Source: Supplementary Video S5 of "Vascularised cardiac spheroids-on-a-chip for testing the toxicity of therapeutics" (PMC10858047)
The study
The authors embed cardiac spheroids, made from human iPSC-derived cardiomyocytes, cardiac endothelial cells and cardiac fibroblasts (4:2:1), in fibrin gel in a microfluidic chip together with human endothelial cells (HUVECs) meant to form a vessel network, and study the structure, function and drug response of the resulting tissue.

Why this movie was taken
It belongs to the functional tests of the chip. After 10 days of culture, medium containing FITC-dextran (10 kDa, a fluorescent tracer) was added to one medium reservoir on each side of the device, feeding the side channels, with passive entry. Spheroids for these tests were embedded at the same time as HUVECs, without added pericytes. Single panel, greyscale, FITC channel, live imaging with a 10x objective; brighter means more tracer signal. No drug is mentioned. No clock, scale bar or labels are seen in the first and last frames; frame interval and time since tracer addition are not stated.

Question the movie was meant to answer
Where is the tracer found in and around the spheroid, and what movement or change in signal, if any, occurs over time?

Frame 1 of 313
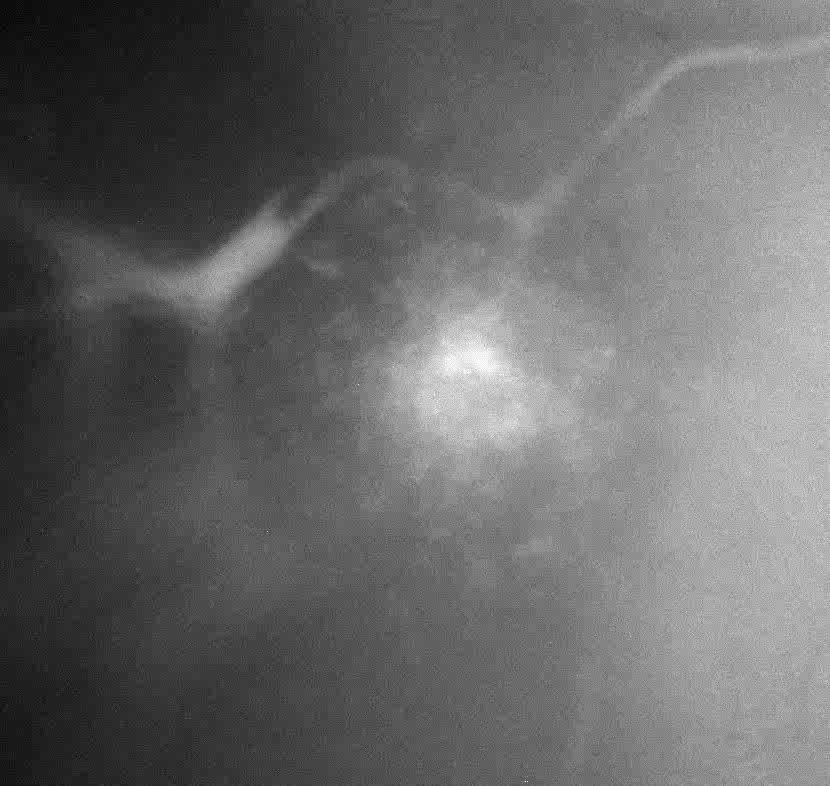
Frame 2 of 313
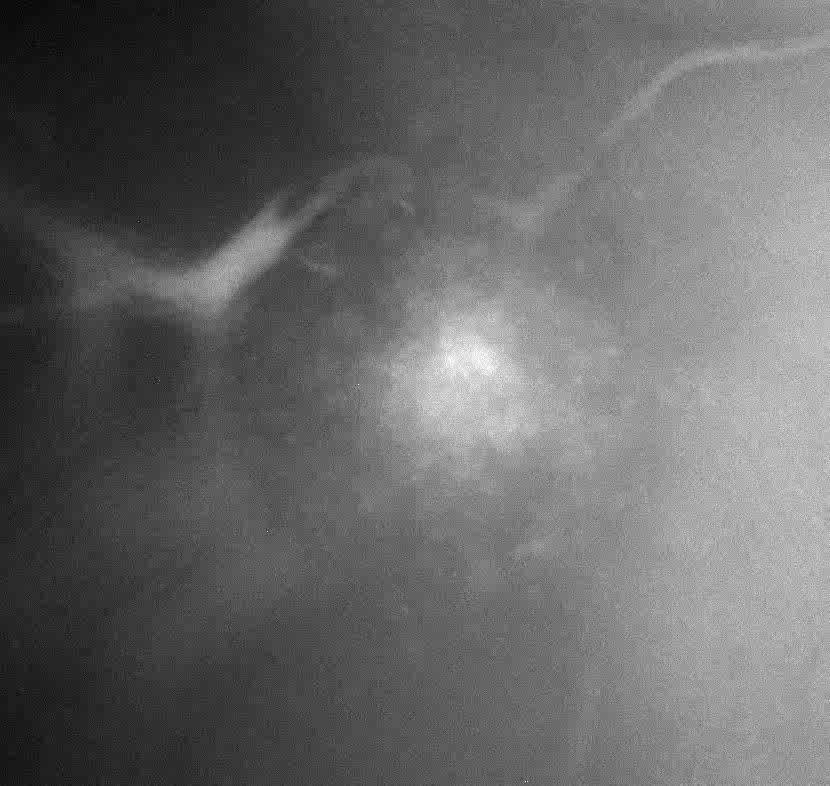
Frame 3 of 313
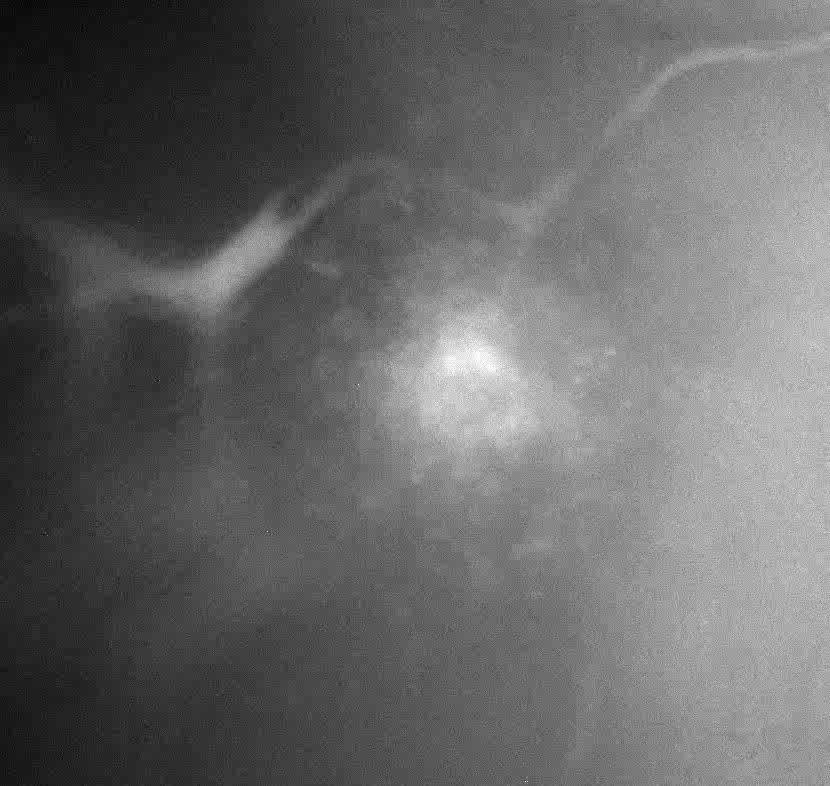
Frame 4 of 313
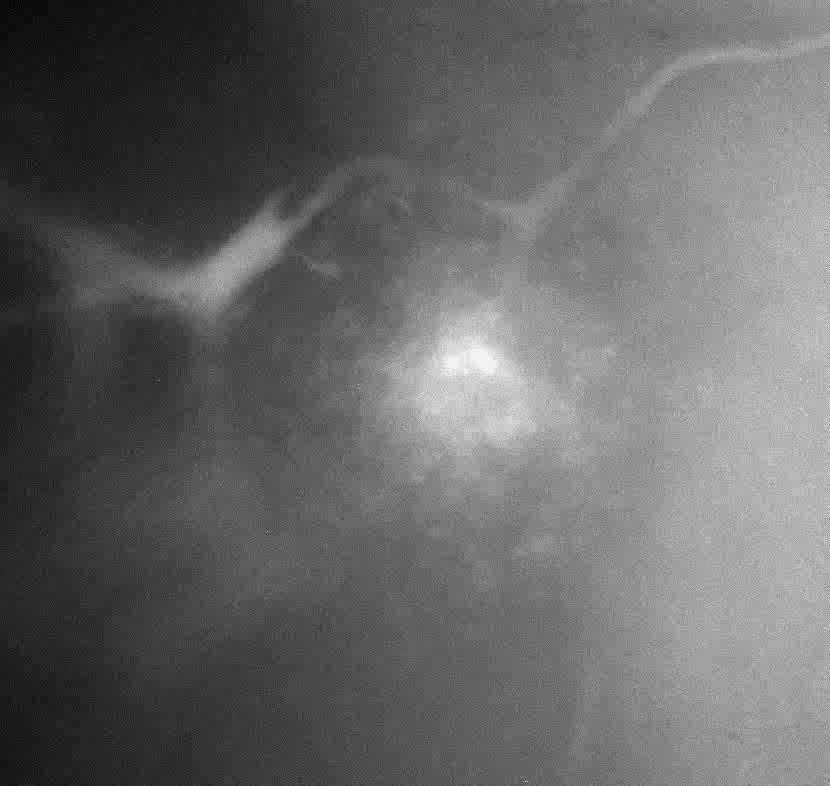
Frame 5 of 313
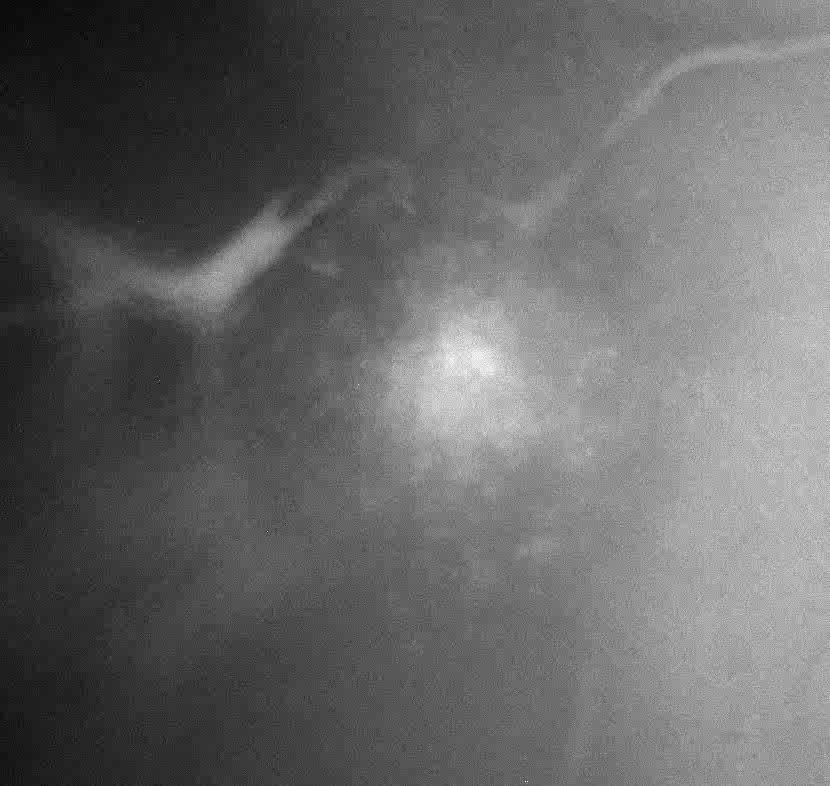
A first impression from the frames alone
The spheroid may be much wider than its bright core, with a vessel wrapping its rim. Seen: the core sits inside a roughly round, dimmer zone with scattered bright specks, and the arching branch curves along part of that zone's outer edge. Inference: the dim zone may be compact living tissue that holds little tracer, with vessels running over its surface, while the bright centre may be damaged cells, trapped tracer, autofluorescence or thickness. This changes what counts as reaching the spheroid: a limb that touches the core's edge would already lie over or inside the tissue.

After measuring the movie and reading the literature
Bright centre of a wider, vessel-threaded heart spheroid
In one beating mini heart tissue, the bright tracer spot is probably the middle of a wider spread-out spheroid; a vessel curves around the outside, a branch also runs to the centre and dims with each beat, and another vessel fills with tracer from the centre outwards.

What cannot be settled here: no brightfield of this field, viability stain, pre-tracer frame, confocal tracer stack or stopped-beat control is available. Everything below concerns one spheroid.

The first reader saw a bright core in a rounder, dimmer, speckled zone, with a vessel arching along its edge. That is there. The core is about 176 pixels across; fine texture continues to about 175-200 pixels from the centre in the clear sectors. Beat-locked change outlines a disc about 500 by 460 pixels, and the region fades less than the gel outside at matched brightness. The edge is gradual. The arch and a left limb lie at 240-260 pixels.

Is the dim zone heart tissue? Fig 6B shows a confocal image said to be of the same spheroid, with a troponin-positive body of about 390 um and spikes to about 560 um, wider than the roughly 315 um core on the paper's bars. The paper reports that embedded spheroids spread. S12 shows a dark centre in a broader body; a suspended spheroid has a sharp edge. Against this, in Fig S9B bright and dark bodies nearly match, scale bars may not agree, and the 500-pixel disc exceeds the troponin extent. In S12, motion spreads beyond the body. So 'wider than its core' is likely, 'much wider' is not shown, and the arch probably runs outside dense tissue.

That vessels merely wrap the surface is incomplete. Averaging about 73 beats shows arch, left limb, a branch from the top and a ring in the core dimming 3-6% per beat; a hole in the ring changes 0.7% and right-hand gel 0.3%. The middle of the arch barely changes and a left gel patch changes 2% oppositely. A wrong-period test gave no pattern. Shift and blur explain it poorly, but tilt or shading is untested and limb width did not shrink. Separately, one forked vessel at the lower core edge fills in the second half, onset moving outwards from frame 162-175 to 244. Part of the core light is therefore probably tracer in connected lumens; most of it does not pulse and its cause is open.

The authors suggest beat-driven flow but say it is undemonstrated. Rhythmic lumen contraction and oscillating bead flow are reported in a similar cardiac chip (PMC10362508). This is a new case of a known kind. Deciding tests: a confocal tracer stack with troponin and viability stains, and the same movie with beating stopped.

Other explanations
1. Bright core = whole compact spheroid, dim zone = scattered cells in gel (the first reader's refuting case). For: in 1 readable paired tracer/brightfield example (Fig S9B right) the bright body (about 275 um) nearly matches the dark body (about 250 um). Against: cTnT in Fig 6B is wider, with spikes; S12 has a two-tier body. 30%, partly a matter of definition.
2. Core = dead cells or autofluorescence alone. Against as sole cause: a branched part of the core pulses 5-6% while the hole inside it changes 0.7%, and the pattern joins outside vessels. Yet about 94% of ring light does not pulse and may be autofluorescence, bound tracer or thickness. Untested. 10% as sole cause, about 50% as contributor (judgement).
3. Beat signal is motion, tilt, defocus or shading. Against: within 90 px of the ring centre the change is nearly one-signed (-113,451 against +1,890); whole-pixel shift plus blur up to sigma 6 px explains 16% of variance. For: tissue does move 1-3 px, limb width did not shrink, and out-of-plane tilt or shading was not tested. 25%.
4. Late forked vessel is focus drift or growth. Against: first-half map shows none, onset moves along the stem. For: beat-free focus control lacking. 10%.

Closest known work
PMC10858047 (source, opened): same spheroid; spread cTnT body shown, beat-driven flow suggested but not demonstrated.
PMC10362508 (opened, passages read) is nearest: vascularized hiPSC cardiac microtissue on chip. Same: vessels in and around the tissue, cardiomyocyte protrusions, lumens that 'contracted rhythmically in synchrony' with cardiomyocytes, bidirectional bead flow. Differs: 2 um beads rather than dissolved tracer. Left as new: a map of beat-locked tracer dimming from rim vessels into one spheroid core, and one vessel filling outwards from the core edge.
PMC8245389 (not opened, abstract): review on compressive and pulsatile forces in beating muscle; concept only.
PMC10873332 (not opened, abstract): endothelial networks around spheroids on chip, not beating.

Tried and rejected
Using beat motion to find the margin: dense flow gave 1.0-1.3 px from the centre to r=275 px against 0.2-0.4 px for a split-frame null, falling only gradually. S12 shows why it fails: beat-locked change extends well beyond the visible body. The same caution applies to the disc of a check. Radial motion was not symmetric (inward 1.4 px at the top, outward up to 3.0 px at lower right), so contraction phase could not be assigned. Timing differences exist between vessel stretches (ring -174, junction -121, upper-right vessel -66 to -93 deg), but about 4 frames per beat, possible aliasing and motion bar a flow direction. Limb width did not shrink at the dim phase (FWHM 26 to 25 px) though its height fell 9.7 to 5.1. Texture map gave no closed outline. First beat-map script ran out of memory, rerun in a check. Literature search was limited to open papers, mostly titles and abstracts.

